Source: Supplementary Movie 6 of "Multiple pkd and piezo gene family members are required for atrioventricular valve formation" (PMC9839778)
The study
The authors use zebrafish embryos and larvae, including mutants for candidate force-sensing membrane channels, to ask how the heart senses blood flow while the valve between atrium and ventricle (atrioventricular, AV, valve) forms.

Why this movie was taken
It is the wild-type recording in the calcium part of the study. A live 78 hpf (hours post-fertilization) larva carries fli1a:Gal4FF; UAS:GCamP6s, a calcium sensor in endothelial cells, including the endocardium lining the heart. The signal is shown in false colour; no colour key is given, but blue to red presumably means low to high. Fifty optical planes 4 µm apart were filmed in turn by spinning disc microscopy, realigned in time and merged as a maximum projection. The paper's matching figure is a ventral view, anterior up, ventricle left, atrium right. Single panel, 30 ms per frame, three cardiac cycles (progress bar on top), clock 0 to 1560 ms. Scale bar 50 µm.

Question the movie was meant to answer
How is the calcium signal distributed across the endocardium of a wild-type heart, and does it differ between phases of the heartbeat?

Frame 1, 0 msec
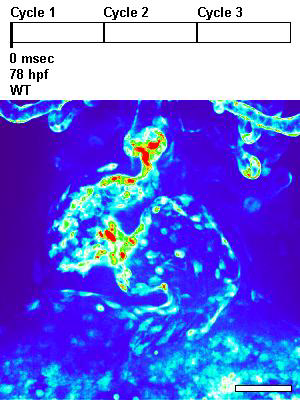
The endocardium is the endothelial sheet lining the heart, and here its cells carry GCaMP6s, which brightens when cytosolic calcium rises. Blood normally passes from the atrium through the AV canal into the ventricle, then out through the outflow tract and bulbus arteriosus toward the gill arches. At this age the AV canal lining is being remodelled into valve leaflets. Pulsing flow shears and stretches these cells, and in other work such forces open membrane channels that admit calcium. The movie asks where that signalling sits, and whether it follows each beat.

The heart appears to be near the end of ventricular ejection, with the atrium relaxed and full: the ventricular endocardium is crowded into a small, folded mass, while atrial cells are spread thinly around a wide, rounded chamber. GCaMP6s signal is already regional. It is strongest in the AV canal and along the outflow tract into the bulbus, intermediate in the ventricle, and low in most atrial cells. The narrow passages, where shear is expected to be high, therefore probably hold elevated calcium. However, one frame cannot separate sustained calcium from a beat-linked rise. Higher sensor expression could also brighten these regions, as could crowded, thickened cells, although a maximum projection keeps only the brightest plane and does not sum overlapping cells.

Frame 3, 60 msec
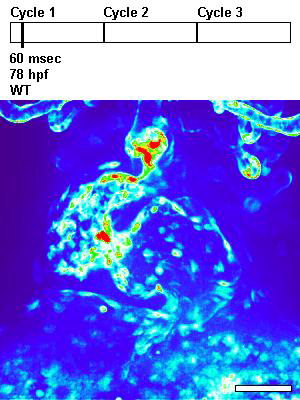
The atrium is starting to contract from its venous end. Over 60 ms its inflow-side wall draws inward and its endocardial cells crowd together, while the wall farther from the inflow still bows outward. This fits the known pacemaker region at the sinus venosus, from which excitation spreads through atrial muscle; the endocardium is carried passively by that muscle. The ventricle is still compact but already lengthens by about 4 µm, as its lower wall slides outward and its outflow end moves toward the bulbus. Ventricular relaxation has therefore probably begun before the atrium squeezes, with little filling so far.

In the AV canal, the strongly signalling cells shift toward the ventricle, and the area at high GCaMP6s level falls by about a third as peaks on the atrial side weaken, while one cluster on the ventricular side stays intense. GCaMP6s usually releases calcium over hundreds of milliseconds, so this quick local dimming more likely reflects canal cells rearranging or tilting than a real calcium drop. The outflow tract and bulbus keep their high signal with little change over this short interval.

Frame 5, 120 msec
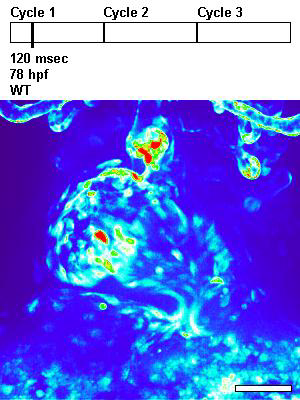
The atrium is now emptying into the ventricle, which relaxes and fills. The inflow end tightens first, its walls converging into a narrow neck; the rest of the atrium then collapses mostly in the second 30 ms, when its cells move fast enough to blur into streaks. This order supports a contraction wave starting at the venous pole, and the early narrowing probably limits backflow into the sinus venosus. The ventricular endocardium, still folded midway through, unfolds into a rounded chamber as incoming blood pushes its wall outward.

The AV canal dims as a group: the area at high GCaMP6s level halves within 30 ms and only starts to recover by the end, while one ventricular-side cluster keeps its peak. Canal cells blur and spread apart at the same time, so motion could produce much of this loss. The persistence of the cluster cannot yet separate sustained calcium from a pulse, because the sensor decays slowly compared with this interval. The ventricle looks dimmer mainly because its crowded cells spread apart. The bulbus stays bright but its high-signal area shrinks by about a fifth, while the ventricular end of the outflow tract loses some peaks as the expanding wall carries it along, so stretching or reorientation could explain these losses without a calcium fall.

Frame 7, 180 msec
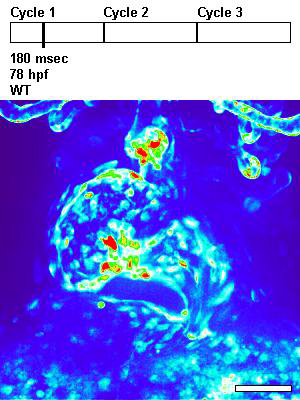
The atrium finishes emptying, and the ventricle reaches about its fullest. The atrial endocardium near the AV canal, smeared by motion 60 ms ago, is now crowded and sharply resolved, so that part has nearly stopped moving. The inflow end still streaks and its outer wall bulges away from the canal, possibly because it contracted first and is already relaxing. The ventricular endocardium stays spread as a round shell, and its outer wall edges inward with little crowding, so ejection has probably not begun. The thin outflow neck agrees. The peak at the bulbus base shrinks and splits in two as the neck straightens, so unfolding or a small calcium fall could be at work there.

The AV canal lining draws together and shifts toward the atrium, and its high-GCaMP6s area rises more than twofold. Peak signal spreads stepwise from one cluster to a second ventricular-side group, then to the atrial side. Canal cells resolve from blur, and they could thicken as the canal narrows before closure; both would brighten them. A calcium rise triggered by filling flow is also possible, since the sensor can respond within this time. The original cluster stays intense throughout.

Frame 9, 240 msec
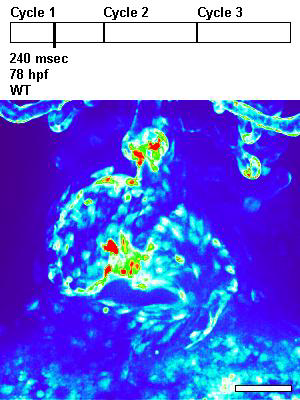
The atrium is relaxing and starting to refill while the ventricle is still full. The atrial outer wall bows outward toward the inflow side, its streaked cells resolving into separate, spread-out cells, and the venous end opens from a tight neck into a broad funnel. This supports the earlier guess that the inflow end, contracting first, also relaxes first.

The ventricle changes shape rather than shrinking: its outflow end draws away from the bulbus, stretching the thin neck between them, while its outer wall bulges further. This could be early contraction before ejection, but late filling or whole-heart displacement is also possible, and no clear emptying is visible.

AV canal cells stay gathered, as expected if the canal is closing, and the area at high GCaMP6s level is the largest so far. Peaks redistribute among them: several small ones appear within the central group while an atrial-side peak fades, probably through cell movement and overlap. The original ventricular-side cluster and the bulbus stay high with filling nearly over, either from sustained calcium or because the sensor has not had time to decay.

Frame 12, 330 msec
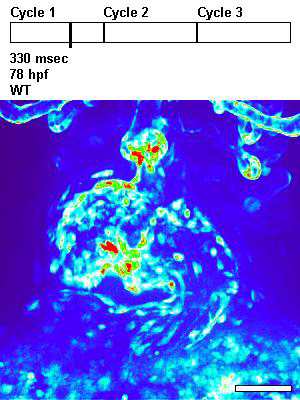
The ventricle is now contracting while the atrium keeps filling. The ventricular endocardium draws inward, first visibly near the outflow end and then along the lower wall, and its cells crowd together. This supports reading the previous shape change as early contraction. The shortening is gradual and the chamber still large; with the outflow neck thin and the bulbus not visibly distended, ejection is probably only beginning. The atrial endocardium resolves from streaks into separate cells around a widening chamber, as relaxation reaches the canal side.

In the AV canal, the original cluster keeps its peak GCaMP6s signal while the neighbouring ventricular-side group shrinks, so the gain during filling was partly transient, through cell movement or calcium. Peaks enlarge at the ventricle's outflow end, where contraction could thicken cells or stretch could admit calcium. One small spot on the atrial lining away from the canal also brightens and lasts to the end of the interval, possibly a single-cell calcium rise. High signal at the bulbus base and neck grows by about 15% while the neck is still thin, so this gain starts before strong ejection shear.

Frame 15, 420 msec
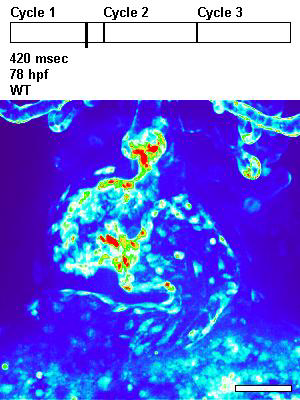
The ventricle is ejecting, while the atrium stays relaxed and wide. The ventricular endocardium steadily draws inward along its lower and outer walls and its cells crowd together. The outflow neck, a thin strand at the start, thickens step by step into a broad connection with the bulbus, probably as blood pushes through and opens it. The bulbus itself does not visibly swell.

High GCaMP6s signal now runs continuously from the base of the bulbus into this neck. Ejection shear could be raising calcium there, but shortening and thickening of the neck lining would also brighten it.

In the AV canal, the original cluster keeps its peak signal while small peaks build up in the central group and on the atrial edge. Canal cells therefore stay bright when forward filling should have stopped, so any shear-driven calcium outlasts the filling flow, or closure strain and backflow maintain it. The atrial spot noted earlier also persists, which argues against a very brief flash, although a second rounded bright cell now lies against it. Another round cell drifts along the atrial wall, probably a labelled cell carried by the incoming blood.

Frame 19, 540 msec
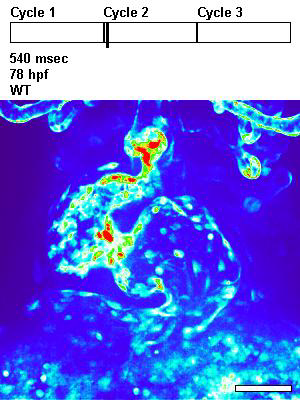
The ventricle finishes ejection and begins to relax, while the atrium is full and its inflow end is just starting to tighten for the next beat. The ventricle is shortest at about 450-480 ms, then lengthens by about 6 µm as its lower wall slides outward and its outflow end moves toward the bulbus. Meanwhile its endocardium folds into a crescent around the AV canal, which is drawn toward the ventricle. A signal-free cleft widens between the canal and the outflow side, probably unlabelled muscle or the groove between the chambers. The atrial endocardium stays spread until the inflow-side wall moves inward near the end. The heart returns to its starting arrangement after about 510 ms, roughly 118 beats per minute.

In the AV canal, the original cluster keeps its peak GCaMP6s signal, while smaller peaks in the central group and on the atrial edge shrink. A similar loss occurred at this phase before, so a persistent core probably coexists with a beat-linked component, though recurring cell rearrangement would repeat too. The atrial spot stretches and dims late, but a second rounded cell is pressed against it, probably carried by blood, so this dimming is hard to assign to the lining cell. The outflow neck and bulbus remain high.

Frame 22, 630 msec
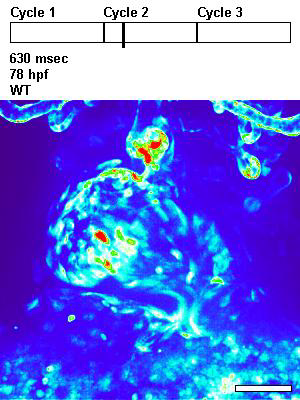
The second beat repeats the first: the atrium squeezes from its venous end and fills the relaxing ventricle. Over the first 60 ms the inflow walls converge into a tight neck while the rest of the atrium stays wide. The main chamber then collapses within about 30 ms, its endocardial cells streaking toward the canal. The ventricular endocardium is already lengthening before this and becomes a round shell in that same step, closing the cleft beside the canal.

In the AV canal, the original cluster again keeps its peak GCaMP6s signal, though its edge shrinks, and its neighbours fall together to moderate levels, so that the high-signal area drops by more than half within 60 ms before partly recovering. The outflow neck thins and its ventricular-end peaks shrink as the wall expands, while the bulbus stays high. The same losses at the same phase show a reproducible, beat-locked pattern on a persistent core. The fall starts before the fastest movement but deepens with it, so cell separation and blur probably explain much of the dimming, with room for a modest calcium fall. A rounded cell comes off the atrial lining spot and moves away from it, so the two are separate cells.

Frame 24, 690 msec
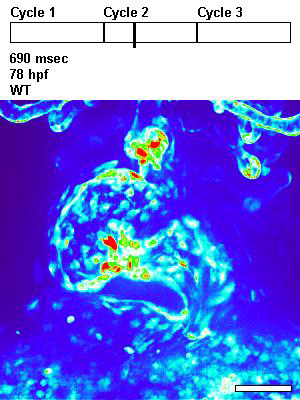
The atrium finishes emptying and the ventricle stays near full, as at this phase of the first beat. The atrial endocardium, streaked by fast collapse, resolves into crowded cells and a waist forms at the AV canal, while the atrial outer wall begins to bulge outward, probably as the early-contracting region relaxes. The ventricular shell draws slightly inward, but the thin outflow neck gives no sign of ejection, and the bulbus-base peak shrinks and splits as it did before.

In the gathering AV canal, GCaMP6s peaks spread in the same order as before: the original cluster persists, the second ventricular-side group enlarges stepwise, then atrial-side peaks appear, and the high-signal area more than doubles. Atrial cells crowd too but gain only scattered small peaks, so crowding alone does not produce this pattern without higher canal calcium or sensor level. Cell thickening and less motion blur remain good alternatives to a calcium rise triggered by filling flow.

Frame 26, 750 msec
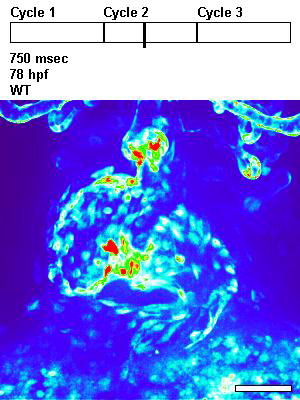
The atrium begins refilling while the ventricle stays full and probably starts to contract with its exits still shut. The atrial outer wall springs outward, mostly in the first 30 ms, and its streaked endocardial cells then resolve into separate, spread-out cells as the venous end opens into a funnel. The ventricle's outflow end drops away from the bulbus, lengthening the thin neck, while its outer wall bulges. Cells along that wall change from a smooth line to a beaded row, perhaps as stretch eases. The same shape change preceded shortening in the first beat, which strengthens the early-contraction reading over late filling.

In the gathered AV canal, the original cluster keeps its peak GCaMP6s signal, while the second ventricular-side group shrinks and small peaks appear in the central group, as in the first beat. Motion or calcium could produce this repeat. At the ventricle's outflow end, one peak shrinks as a neighbouring one appears, perhaps through tilting of the stretched lining. The bulbus stays high, and its high-signal area begins to grow while the neck is still thin, as it did before ejection in the first beat.

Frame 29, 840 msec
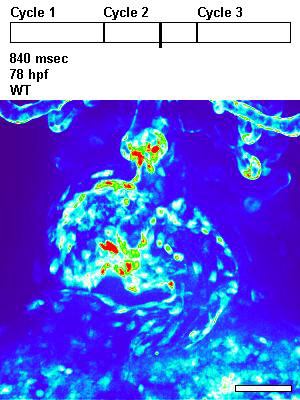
The ventricle is now shortening while the atrium keeps filling, as at this phase of the first beat. Near the outflow and along its lower and outer walls, the ventricular endocardium draws inward and its cells crowd together. The outflow neck stays thin and bent and the bulbus does not swell, so ejection is at most beginning. The atrial endocardium meanwhile spreads gradually, and canal-side cells separate into distinct spots as that wall relaxes.

In the AV canal, the original cluster keeps its peak GCaMP6s signal, while the second ventricular-side group and central peaks shrink, repeating their earlier loss. The ventricle's outflow end and the bulbus stay high, with somewhat larger peaks.

A small spot on the atrial lining, above the signal-free space below the AV canal, reaches peak signal midway and stays there, apparently the one seen in the first beat. Its return during atrial filling argues against a random calcium event: stretch-triggered calcium entry is possible, but so is repeated reorientation of a bright cell. Late in the interval another bright, oval cell appears in the atrium near the AV canal. It had no counterpart at this phase of the first beat, so it is probably a labelled cell arriving with the blood.

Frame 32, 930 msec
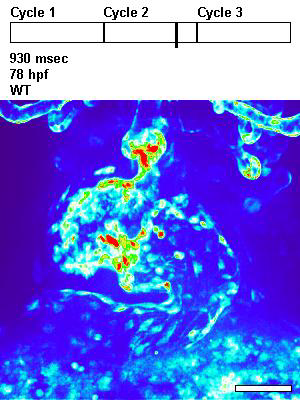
The ventricle is ejecting while the atrium stays wide and full, as in the first beat. The lower ventricular endocardium draws up and in, its cells crowd together, and the signal-free space below the AV canal widens. The outflow neck thickens gradually, consistent with blood opening it, although the bulbus does not visibly swell.

At the bulbus base, the GCaMP6s peaks enlarge, one lengthening into the neck, so this region has a beat-linked component on top of its persistent signal. Ejection shear could raise calcium there, but the gain was already under way before the neck opened, and a small bright pocket beside the neck merges with the peak, so wall strain, folding or rotation of the lining could also enlarge it.

In the AV canal, the original cluster keeps its peak, while small peaks again emerge in the central group and on the atrial edge as the gathered cells shift with the ventricle. Their repeat ties them to ejection, with closure strain or rearrangement both possible. The atrial lining spot persists, favouring more than a brief flash. The bright cell that appeared in the atrium near the AV canal reaches peak and drifts about 15 µm through the cavity, which fits a cell carried by blood rather than a flash in the lining.

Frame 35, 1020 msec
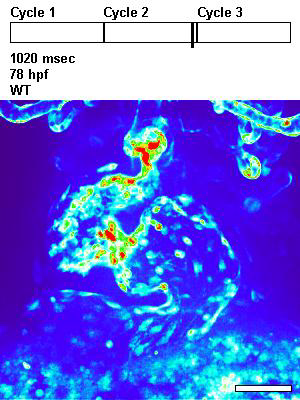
The ventricle finishes ejection while the atrium stays full, as in the first beat. The ventricle reaches its shortest near 960-990 ms and then lengthens by about 3 µm, so relaxation is probably starting. Its endocardium folds into a crescent around the AV canal, and the cleft beside the canal opens most in the last 30 ms as the canal is drawn toward the ventricle. In a vessel lateral to the bulbus, probably a gill-arch artery, a bright spot advances about 10 µm away from the midline. A labelled cell carried by the ejected blood could do this, though neighbouring wall cells brightening in turn could look similar.

In the AV canal, the original cluster keeps its peak GCaMP6s signal but changes shape as a small peak emerges beside it. Peaks in the central group persist, while those on the atrial edge shrink, so the canal does not dim as a unit. The atrial lining spot also weakens, repeating its earlier late dimming before that wall visibly contracts. It is distinct from the bright mobile cell, which continues to drift through the atrial cavity at a high level. The outflow neck and bulbus base stay high throughout, so their gain lasts at least until late systole.

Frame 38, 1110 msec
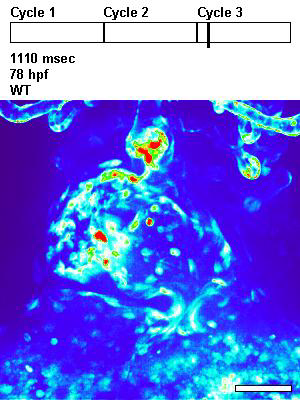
The third beat begins: the ventricle relaxes, then the atrium contracts from its venous end and fills it. The ventricle lengthens steadily by about 10 µm. The inflow walls draw in over 60 ms, then converge into a neck as the atrial roof flattens, the ventricular endocardium unfolds and the cleft beside the AV canal closes, mostly within the last 30 ms.

In the AV canal, the original cluster keeps its peak GCaMP6s signal, but central and atrial-edge peaks already shrink while the canal is still gathered, and its high-signal area then falls to about a third. Part of the loss precedes rapid spreading, so a modest calcium fall at the end of ejection is plausible, though gradual tilting remains possible.

The atrial lining spot fades and does not return as the atrium contracts, as in the first beat. The other bright spot in the atrium is the mobile cell. It separates from a dim cell fixed beside it and moves about 10 µm toward the AV canal, at peak signal by the end, so it is probably blood-borne. The outflow neck thins while the bulbus base stays high. In the gill-arch artery, the bright spot advances about 6 µm more, slowing and dimming as ejection ends, which favours a cell carried by blood.

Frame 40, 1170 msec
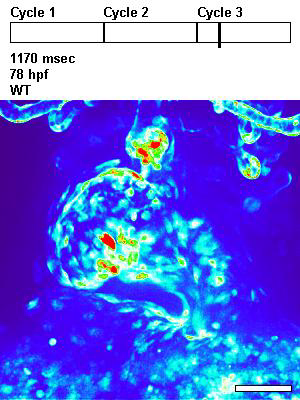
The atrium now ejects into the relaxing ventricle. Its endocardium sweeps toward the AV canal as blurred streaks in the first 30 ms, then resolves into crowded cells, while the venous end stays pinched, probably limiting backflow. The ventricular endocardium meanwhile opens into a smooth, round shell.

In the AV canal, the original cluster keeps its peak GCaMP6s signal and enlarges even during the fastest movement, so reduced blur alone is unlikely to explain that gain. The second ventricular-side group widens mainly in the last 30 ms, and moderate signal gathers toward the atrium, a sequence now seen in all three beats. Filling shear could be raising calcium, but cell tilting would also repeat. The bright mobile cell loses its peak signal as the atrium collapses, and a duller round cell, possibly the same one, lies nearer the canal afterward. The atrial lining spot was already dim.

The elongated peak at the bulbus base shrinks and divides as the neck straightens. This loss after ejection supports a beat-linked component there, although the pocket beside the neck re-emerges, so unfolding of the lining may contribute.

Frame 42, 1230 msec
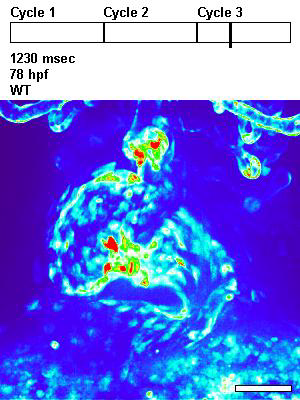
The atrium passes from emptying to refilling, while the ventricle stays full and probably begins to tense with its exits closed. The outer atrial wall already bulges in the first 30 ms, then springs outward in the second, when its cells streak and the pinched venous end opens into a funnel. The ventricular shell barely shrinks, but its outflow end draws away from the bulbus, lengthening the neck, as it did before shortening in both earlier beats.

In the gathered AV canal, the original cluster keeps its peak GCaMP6s signal. An atrial-side peak appears and then fades, while an elongated peak in the central group grows even as atrial recoil signals that forward flow is ending. If filling shear raises calcium, the response therefore lags it; closure strain or cell rearrangement would also fit. At the ventricle's outflow end, the peak becomes rounder and then shrinks as the neck lengthens, so tilting is likely. The bulbus base keeps two strong peaks before ejection, supporting its sustained component.

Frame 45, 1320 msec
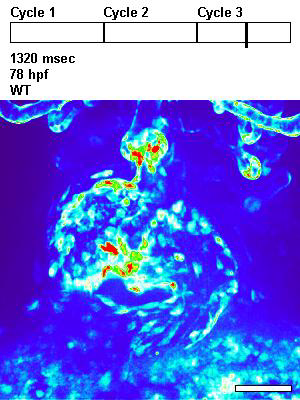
The ventricle moves from tensing into shortening while the atrium refills, as at this phase of both earlier beats. The ventricle's outflow end keeps drawing away from the bulbus and its outer and lower walls edge inward as their cells crowd. The neck only grows longer and more bent, and the bulbus does not swell, so substantial ejection has probably not begun. The atrial endocardium resolves from streaks into separate cells around a wide chamber.

GCaMP6s peaks at the ventricle's outflow end nevertheless enlarge stepwise, as in both earlier beats. Ejection shear is therefore unlikely to start this gain; wall strain or tilting and thickening of the lining fit better.

In the AV canal, the original cluster holds its peak but elongates, while the central peak becomes more compact, probably through reshaping. The atrial lining spot above the signal-free space below the AV canal climbs to peak as that space narrows. This third return during filling strengthens beat-locking, but still cannot separate stretch-triggered calcium from reorientation.

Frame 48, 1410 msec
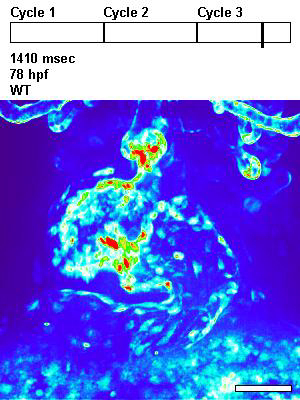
The ventricle moves into ejection while the atrium stays wide and full. The ventricular endocardium crowds as its lower wall draws steadily upward, and the outflow neck thickens mainly in the last 30 ms. A thin labelled strand beneath the heart, possibly venous endothelium, hardly moves and is uncovered as the ventricle retreats. The signal-free space between the strand and the AV canal is therefore probably outside the chambers; it is separate from the cleft on the other side of the canal, toward the outflow.

At the bulbus base, the pocket beside the neck reaches peak GCaMP6s signal within 30 ms, before the neck clearly thickens, then joins the lengthening main peak. Early wall strain or a first trickle of flow could raise its calcium, but folding probably helps join the peaks.

In the AV canal, the original cluster keeps its peak, while the second ventricular-side group loses its peak and a small one appears on the edge facing the atrium. These opposite changes argue against a uniform canal calcium rise; local strain or cell reorientation fits better. The atrial lining spot persists.

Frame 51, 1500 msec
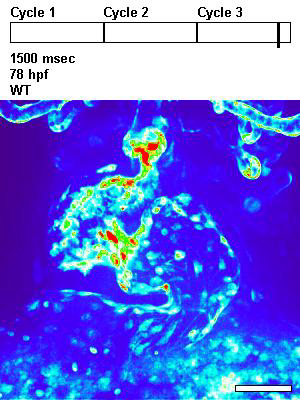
The ventricle is ejecting while the atrium stays wide and full, as in both earlier beats. The ventricular endocardium draws in steadily and its cells crowd together. The cleft beside the AV canal widens, and the outflow neck thickens into a continuous connection with the bulbus.

At the bulbus base, the GCaMP6s peak facing away from the ventricle enlarges stepwise toward the main peak, and moderate-to-high signal strengthens along that side of the bulbus wall. The bulbus outline barely changes, so folding explains this gain less well than at the neck. An ejection-linked calcium rise, perhaps from shear or wall strain, becomes more plausible, although out-of-plane tilting remains possible.

In the AV canal, the original cluster stays at peak but shrinks. A small peak forms on the atrial edge, as in earlier ejections, while one on the arm toward the outflow side fades. This again suggests cell-specific strain or rearrangement over a sustained core. The atrial lining spot persists.

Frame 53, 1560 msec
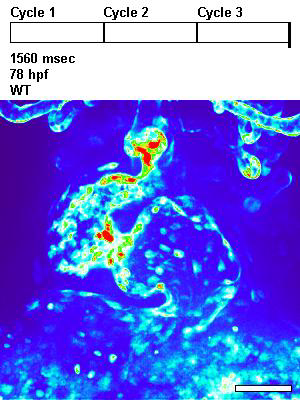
The ventricle passes from ejection into early relaxation while the atrium begins its next contraction. Its endocardium stays crowded around the AV canal and the cleft beside it widens, but the chamber lengthens by about 6 µm from its shortest; in the last 30 ms, the atrial wall draws in near its venous end, returning the heart to its starting arrangement.

In the AV canal, the original cluster keeps its peak GCaMP6s signal and gains a neighbour on its cleft side, while the atrial-edge peak is lost and central peaks shrink. A similar mixed change ended the second beat. The atrial lining spot dims late, and the two bulbus-base peaks separate as the upper one shrinks, with calcium decline or tilting both possible.

Across three beats, wild-type endocardium shows high signal in the AV canal and outflow tract, with a repeatable rhythm: high-signal area in the canal is smallest as the atrium starts to empty and largest as filling ends, and that at the bulbus base is largest during ejection. Peak regions may saturate the display, so the movie supports a persistently high canal core but could hide fluctuations within it.

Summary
The wild-type heart pumps blood from atrium to ventricle to bulbus, and muscle contraction and blood movement repeatedly deform its endocardium. Three beats of about 510 ms each run in sequence (about 118 per minute). In the first, the atrium contracts from its venous end (about 30-150 ms), probably limiting backflow, and the ventricle fills by about 180 ms. The ventricle then changes shape, shortens from about 330 ms and ejects through the outflow neck until it is shortest at 450-480 ms, while the atrium refills. It lengthens again before the atrium squeezes, so relaxation probably begins first. The second and third beats repeat this order, with atrial emptying at about 630-690 and 1140-1200 ms and the ventricle shortest at about 960-990 and 1470-1500 ms.

GCaMP6s signal stays highest in AV canal cells and along the outflow tract into the bulbus. One ventricular-side canal cluster remains at peak throughout. Smaller peaks around it, at the bulbus base and on the atrial lining wax and wane with the beat. Calcium entry through force-sensitive channels could contribute, but the movie does not test that.

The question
The movie answers this partly. The distribution is clear: signal is high in the AV canal and outflow tract, intermediate in the ventricle and low in most of the atrium, during filling (750, 1170 msec), early contraction (330) and late ejection (0, 1560). The display also differs between phases. In every beat, high-signal area in the canal is smallest as the atrium starts to empty (90, 600, 1110 msec), rises about fourfold by the end of filling (210, 720, 1230) and makes a smaller second rise in ejection. At the bulbus base and neck it is lowest near full ventricle and about 45% larger in ejection (450, 960). Whether calcium follows is uncertain. The canal low coincides with blur, and in the paper's recording of the triple channel mutant, peak signal still swings strongly with each beat, so such swings do not by themselves show channel-driven calcium. In its silent-heart recording the signal stays flat. Without an expression reference, the map may partly show sensor level; possible display saturation, slow GCaMP6s decay and time-realignment of planes also limit calcium timing.

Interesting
1. A small spot on the atrial lining, above the space below the AV canal, reaches peak in all three beats while the atrium fills, and dims before or during contraction. It could mark a stretch-responsive cell or a reorienting bright one. In the first beat a second rounded cell lies against it. Confidence is high for recurrence, low for cause. Test: a calcium-insensitive reference in the same cells, with the heart briefly stopped.

2. The ventricle's outflow end and the bulbus base brighten during early contraction, before the neck clearly thickens (330, 840, 1320 msec). Wall strain may therefore act before ejection shear. Confidence is moderate for timing, low for calcium. Test: ratiometric single-cell tracking with simultaneous blood-cell velocimetry, then reduced blood viscosity.

3. Bright rounded cells travel with the blood. One crosses the atrial cavity in the second beat only (840-1110 msec). Another moves about 16 µm along a probable gill-arch artery (930-1110) and slows as ejection ends. Round spots near the yolk also come and go. They may be fli1a-labelled blood or detached endothelial cells. Confidence is high that some are moving cells, low for identity. Test: fast single-plane imaging with blood, macrophage and thrombocyte reporters.

